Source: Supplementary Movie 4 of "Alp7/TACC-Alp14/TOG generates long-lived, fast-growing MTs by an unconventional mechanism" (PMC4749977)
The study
The authors rebuild dynamic microtubules from purified S. pombe tubulin in a flow chamber, without cells, and test how Alp14 (a TOG-family microtubule polymerase) and its TACC-family binding partner Alp7 affect them.

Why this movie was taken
To view Alp14 directly on microtubules with and without Alp7. Dual-colour TIRF. Left panel: eGFP-Alp14 alone; right panel: eGFP-Alp14 plus Alp7 (Alp7 carries no fluorescent label). Microtubules grow from stabilised pig brain tubulin seeds fixed to the glass, using 6 µM S. pombe tubulin with 2.5% (150 nM) rhodamine-labelled brain tubulin. Red is rhodamine tubulin. Green is both the Alexa488-labelled seeds and Alp14-GFP, so colour alone does not separate them. White arrowheads are the authors' annotations. Printed clock 0 to 591 s over 80 frames (about 7.5 s apart if evenly spaced); scale bars 2 µm. Alp14 and Alp7 concentrations are not stated for this movie.

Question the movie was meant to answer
Does adding Alp7 change where Alp14-GFP is found on the microtubules, or how the microtubules grow and shrink?

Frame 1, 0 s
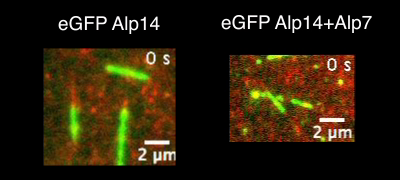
Fission yeast tubulin is assembling here without cells: GTP-tubulin dimers add to the ends of stabilised brain-tubulin seeds, and the resulting lattice switches between growth and shrinkage as its GTP cap is renewed or lost. Plus ends normally grow faster than minus ends. From other work, TOG-family polymerases such as Alp14 bind free tubulin and speed its addition at plus ends, while the TACC protein Alp7 binds Alp14 and helps to place it on microtubules in cells. The experiment asks whether Alp7 alone, with no other cell factors, changes where Alp14 sits or how the polymer behaves.

With Alp14 alone, two seeds already carry short rhodamine-tubulin extensions at one end, so assembly has begun; these are probably plus ends, though polarity is unmarked. The third seed has no clear extension. Neither extension shows obvious Alp14-GFP along its length, and signal at the seed boundary cannot be assigned, because Alexa488 seeds share that channel.

With Alp7 added, the seeds have no definite extension yet. A compact spot at one seed's end contains both tubulin and Alexa488 or GFP signal; it could be an Alp14–Alp7–tubulin cluster, a seed fragment or an aggregate. One frame cannot reveal rates, and differing seeds and background make brightness comparisons between chambers unsafe.

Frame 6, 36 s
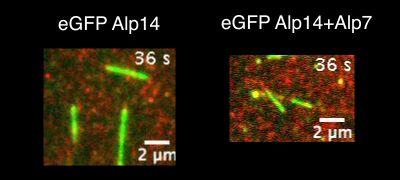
With Alp14 alone, the longer extension has undergone catastrophe. It persists on its seed until about 21 s, shrinks to a stub by 29 s and is essentially gone by 36 s, so a micrometre or more of fission yeast lattice disappears within about 15 s. The likely cause is loss of the GTP cap, after which GDP-tubulin protofilaments peel apart; the stabilised seed resists and stays as a template. The neighbouring seed's shorter extension also shrinks after 6 s, leaving at most a small stub, though a defocused frame at 14 s blurs the timing. Neither extension shows clear Alp14-GFP along its lattice or at its end. Alp14 therefore does not prevent catastrophe here, as expected of a polymerase that mainly speeds tubulin addition.

With Alp7, a faint tubulin streak near the angled seed's upper end may be new growth, but it barely exceeds background. The compact spot stays put, so it is probably stuck to the glass.

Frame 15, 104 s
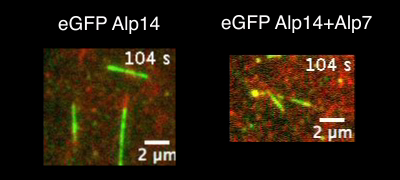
With Alp14 alone, one of the bare seeds templates a new round of growth, so catastrophe left its end competent to elongate. The stub of rhodamine-tubulin at the upper end of the long vertical seed lengthens gradually from about 0.4 µm at 36 s to about 1.2 µm by 104 s, roughly 0.7 µm/min. Tubulin addition is therefore much slower than the earlier collapse, as expected when growth proceeds dimer by dimer while shrinkage releases stored lattice strain. The new lattice shows rhodamine without clear Alp14-GFP along it or at its tip; Alp14 could still be bound too sparsely or briefly to detect. The other vertical seed carries at most faint stubs.

With Alp7, no definite elongation occurs. Weak signal in both channels persists between the two seeds and toward the compact spot. It could be a short, Alp14-carrying microtubule, perhaps from the second seed rather than the angled one as I suggested earlier, but it is too faint to decide.

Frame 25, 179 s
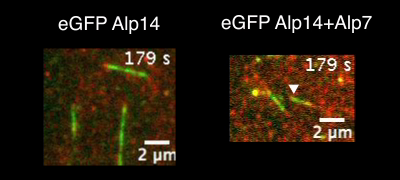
With Alp14 alone, the regrown extension on the long vertical seed stalls and then undergoes catastrophe. Its rhodamine lattice holds at about 1.2 µm until roughly 149 s, apart from a brief loss of focus near 119 s. It then loses about half its length by 164 s and is a short stub by 179 s. The left vertical seed also grows a fainter extension, approaching 1 µm by 149–157 s, and loses it by 164 s. Cap loss is the likely trigger at each end; that both fall close together may be chance. A small rhodamine patch at one end of the angled upper seed from about 172 s may be new assembly. No clear Alp14-GFP tip is seen.

With Alp7, the angled seed's upper end carries a strong spot in both channels from about 111 to 141 s, which is gone by 149 s. It appears and vanishes abruptly without moving, so an Alp14–Alp7–tubulin cluster that bound and left is likelier than growth and shrinkage. The second seed's near end brightens in the GFP channel from about 134 to 172 s while other seeds fade, so Alp14 is probably gathering there. The authors' arrowhead now marks this end, where elongation is not yet clear.

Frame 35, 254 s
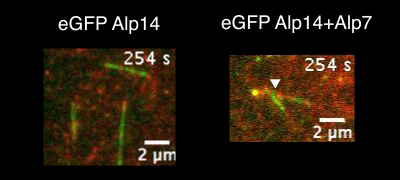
With Alp7 present, Alp14 now rides the growing end of a microtubule. A compact GFP spot stands just off the second seed's near end by about 186 s and moves steadily toward the angled seed, keeping nearly constant brightness until it starts to overlap that seed. Rhodamine lattice fills in behind it, with much less GFP. Because the spot leaves the seed, it must be Alp14-GFP and not Alexa488. From 194 s the end advances about 1.1 µm in 60 s, roughly 1.1 µm/min. With no motor present, the likely mechanism is that Alp14–Alp7 complexes hold or repeatedly rebind the newest tubulin as it is added, probably at a plus end. In budding yeast the related polymerase Stu2 needs unpolymerised tubulin to concentrate at the end (PMC5999394). By 254 s the tip overlaps the angled seed, so its Alp14 is harder to separate from seed signal.

With Alp14 alone, the long vertical seed carries only a short rhodamine stub. The left vertical seed grows a faint extension to about 0.8 µm by 247 s, with a weak GFP dot near its end from about 232 s, and then starts to lose it. That dot is only a little above background and does not travel far, so Alp7 still appears to give much stronger, longer-lasting tip accumulation, though from one microtubule.

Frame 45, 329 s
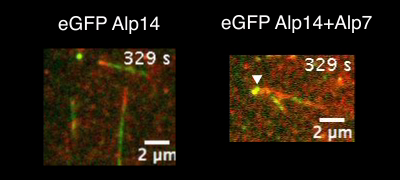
With Alp7, the same microtubule appears to keep growing past the angled seed with Alp14 still concentrated at its tip. The GFP spot separates from that seed by about 291 s and reaches the compact spot by about 329 s, leaving a rhodamine-rich lattice behind it. It advances at about 1 µm/min, close to its earlier rate, so Alp14 tracks assembly for over two minutes. A new start from the angled seed is possible, but the lattice lines up with the second seed. Lattice without a GFP spot also appears beyond that seed's far end. About a micrometre comes into view between roughly 276 and 299 s, partly perhaps as a floating end settles toward the glass, so neither its growth rate nor its polarity is clear.

With Alp14 alone, the long vertical seed's extension advances about 1 µm (roughly 0.8 µm/min) without a distinct GFP spot. The upper seed's extension grows to about 0.8 µm and does carry one: a faint GFP dot leaves the seed end from about 276 s and moves out with the tip, dimmer behind. The long seed's equally rhodamine-rich lattice lacks such a dot, so rhodamine leaking into the GFP channel cannot explain it. Alp14 can therefore sit at a growing tip without Alp7, but not at every tip. The bright spot that lands off the microtubules is probably an aggregate.

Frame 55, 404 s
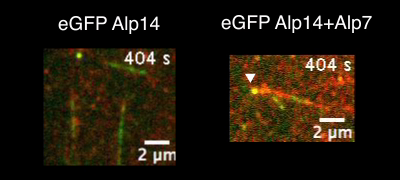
With Alp14 alone, two growing ends undergo catastrophe at different times, as expected if each loses its GTP cap independently. The upper seed's rhodamine extension shortens by 351 s and is gone by about 359 s; the faint Alp14-GFP dot at its tip dims from 336 s and disappears with it, so Alp14 does not stay with the shrinking end. The long vertical seed's extension shortens slightly by 366 s, then loses over 1 µm by 374 s, leaving a short stub. Meanwhile the left vertical seed's fainter extension grows from a stub to about 0.9 µm by 404 s, without a clear GFP tip.

With Alp7, the long microtubule survives the whole interval, and its rhodamine lattice still joins the second seed to the compact spot. The Alp14 tip and that spot fuse into one by about 351 s, and the spot then stays put. The authors' arrowhead moves slightly beyond it, but I see no clear lattice or GFP there until perhaps a faint GFP trace at 404 s. The tip may have stalled against the stuck spot, slowed, or grown on with too little Alp14 to detect. Alp14–Alp7 may protect this microtubule from catastrophe, but anchoring at the spot could too, and one example cannot separate these.

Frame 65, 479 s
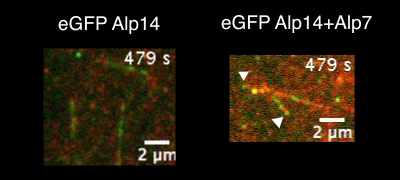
With Alp7, a second microtubule now carries Alp14 at its growing end, so tip tracking here is no longer a single case. Alp14-GFP brightens at the angled seed's lower end by about 411 s, then moves outward about 0.6 µm by 456 s (roughly 1 µm/min), with rhodamine lattice appearing behind it. Growth then pauses, and the tip steps back slightly at 479 s while its GFP dims modestly, perhaps because fewer tubulin-binding complexes remain there, though the direction of cause is unclear.

The first microtubule has probably grown past the stuck spot. From about 426 s a GFP dot lies clearly beyond it and drifts outward at about 0.4–0.5 µm/min, though the lattice linking them is weak. The tip therefore did not stop at the spot for good, which weakens anchoring at the tip as the reason for its survival.

With Alp14 alone, two ends complete a cycle of growth and collapse. The long vertical seed's stub regrows to about 0.7–1 µm by 441–456 s, and the left vertical seed's extension reaches about 1.4 µm; both are lost by 464 s. A weak GFP dot lies near the left seed's tip at 426–441 s, while the long seed's tip shows none clearly.

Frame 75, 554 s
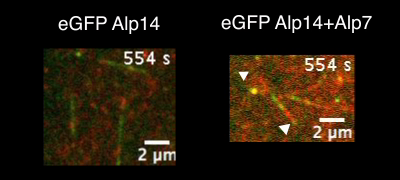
With Alp7, the first long microtubule now undergoes catastrophe. Between 486 and 494 s it loses both the rhodamine lattice joining the second seed to the stuck spot and the Alp14 dot beyond. Roughly 4 µm disappears within one step of about 7.5 s, far faster than it grew, as expected when cap loss lets GDP-tubulin protofilaments peel apart. No Alp14 spot is seen following the shrinking end. Alp14–Alp7 therefore does not confer lasting protection from catastrophe, which weakens my suggestion at 404 s. The second seed and lattice at its far end persist.

The angled seed's microtubule resumes steady growth, adding nearly 1 µm by 554 s (about 0.7 µm/min). Its tip Alp14 drops abruptly to roughly half or less between 494 and 501 s, probably as several molecules leave together, but a weaker spot stays with the tip throughout. Growth continues across the drop, so its rate does not simply follow the amount of visible Alp14.

With Alp14 alone, instability continues. The upper seed's extension reaches about 1.4 µm by 516 s and is gone by about 524 s. The long vertical seed regrows to about 0.7 µm, loses that by 531 s and starts again. Neither shows a clear GFP tip.

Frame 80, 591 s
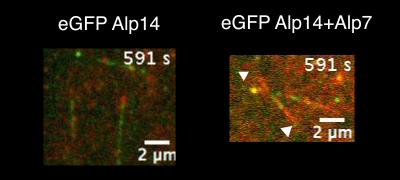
With Alp7, the angled seed's microtubule is still growing, but more slowly. Its tip advances by roughly 0.3 µm, about 0.4 µm/min compared with 0.7 µm/min before, although so small an advance is uncertain. Weak Alp14-GFP stays with the tip from frame to frame and is faintest at 591 s, so few complexes remain there. The second seed keeps its far-end lattice, but its near end shows no definite regrowth after catastrophe.

With Alp14 alone, a short rhodamine extension on the long vertical seed becomes clearer from 569 s, reaching about 0.7–0.8 µm before growth stops, and the upper seed carries a small rhodamine patch at one end. Neither has a clear GFP tip.

Across the movie, Alp14 with Alp7 tracked two microtubule tips strongly and for minutes without other cell factors, but catastrophe still occurred. Alp14 alone gave only faint tip spots on some growing ends, so Alp7 seems to strengthen and prolong a tip association that Alp14 can make by itself. Ends without Alp7 collapsed repeatedly, against one clear collapse with it, which hints at longer survival. Effects on growth rate or catastrophe frequency need many more microtubules.

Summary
Purified fission yeast tubulin adds to the ends of stabilised seeds, and the new lattice grows until it probably loses its GTP cap, then collapses to a seed that can template growth again. With Alp14 alone, three seeds repeat this cycle. Extensions reach about 0.8–1.5 µm at roughly 0.6–0.8 µm/min, with collapses near 10–36, 150–164, 250–261, 351–374, 456–464 and 516–531 s. Most tips carry no distinct Alp14-GFP, but a faint dot rides the upper seed's tip from about 276 to 344 s and vanishes as it collapses. Weaker dots appear near the left seed's tip at about 232–247 and 426–441 s.

With Alp7, little definite growth occurred until about 186 s. Alp14-GFP then left the second seed on a growing end at about 1.1 µm/min, with rhodamine lattice filling in behind it. From about 411 s Alp14 also marked a second microtubule's tip, on the angled seed. The first microtubule lost about 4 µm between 486 and 494 s, while the second kept growing to 591 s with a dimmer but continuous Alp14 tip. Alp14–Alp7 complexes probably bind and rebind newly added tubulin at these ends, which are probably plus ends.

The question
The movie answers partly. For location, it supports a change of degree: with Alp7, Alp14-GFP forms a clear spot on two growing tips and stays for minutes (186 to about 321 s; 411–591 s). Its movement away from the seeds rules out Alexa488. With Alp14 alone, tip spots are faint, briefer and missing from the long seed's well-labelled end at 254–359 s. Alp7 therefore seems to strengthen tip association, not create it. The authors' movie legend says that added brain tubulin partly suppresses tracking by Alp14 alone and that Alp7 restores it, which fits; the movie has no condition without brain tubulin to test that cause. Unstated concentrations and different backgrounds limit brightness comparisons.

For dynamics, it only hints. Growth rates overlap (about 0.4–1.1 µm/min with Alp7, 0.6–0.8 without), and the legend likewise describes only a slight increase. Ends with Alp14 alone collapsed repeatedly, typically after one to two minutes of growth, while the first Alp7 microtubule lasted about 300 s and the second was still growing after 180 s. That suggests longer survival, but it rests on two microtubules, and the collapse by 494 s shows that catastrophe still occurs. In the authors' dark-field movie (Supplementary Movie 3), one microtubule with Alp7 lasts across the roughly 1,300 s shown, reaching well over 10 µm, so a survival effect is plausible.

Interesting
First, growth rate does not simply follow visible Alp14. The angled seed's tip GFP fell by about half or more in one step at 494–501 s, yet its microtubule went on at about 0.7 µm/min. So abrupt a drop, while the seeds barely dimmed, argues against bleaching as the whole cause; several molecules may have left together. Confidence is moderate. Counting single Alp14-GFP molecules while measuring growth would test this.

Second, Alp14 alone can reach a tip but seems to hold it poorly. The upper seed's dot was visible for about 70 s, while the long seed grew at the same time without one. Brain tubulin may occupy Alp14 or make a poorer end, and Alp7 may offset this by linking Alp14 molecules into a complex with more binding sites. I am fairly sure of the dot and guessing at the cause; varying the brain-tubulin fraction with and without Alp7 would test it.

Third, one end of the second seed was tracked while lattice at its far end had no GFP spot and survived the near end's catastrophe. Alp14–Alp7 may recognise plus-end structure, or slow growth may offer too few sites. Confidence is low to moderate, because polarity is unmarked and the far lattice came into view too abruptly to be sure how it formed; polarity-marked seeds would separate these.

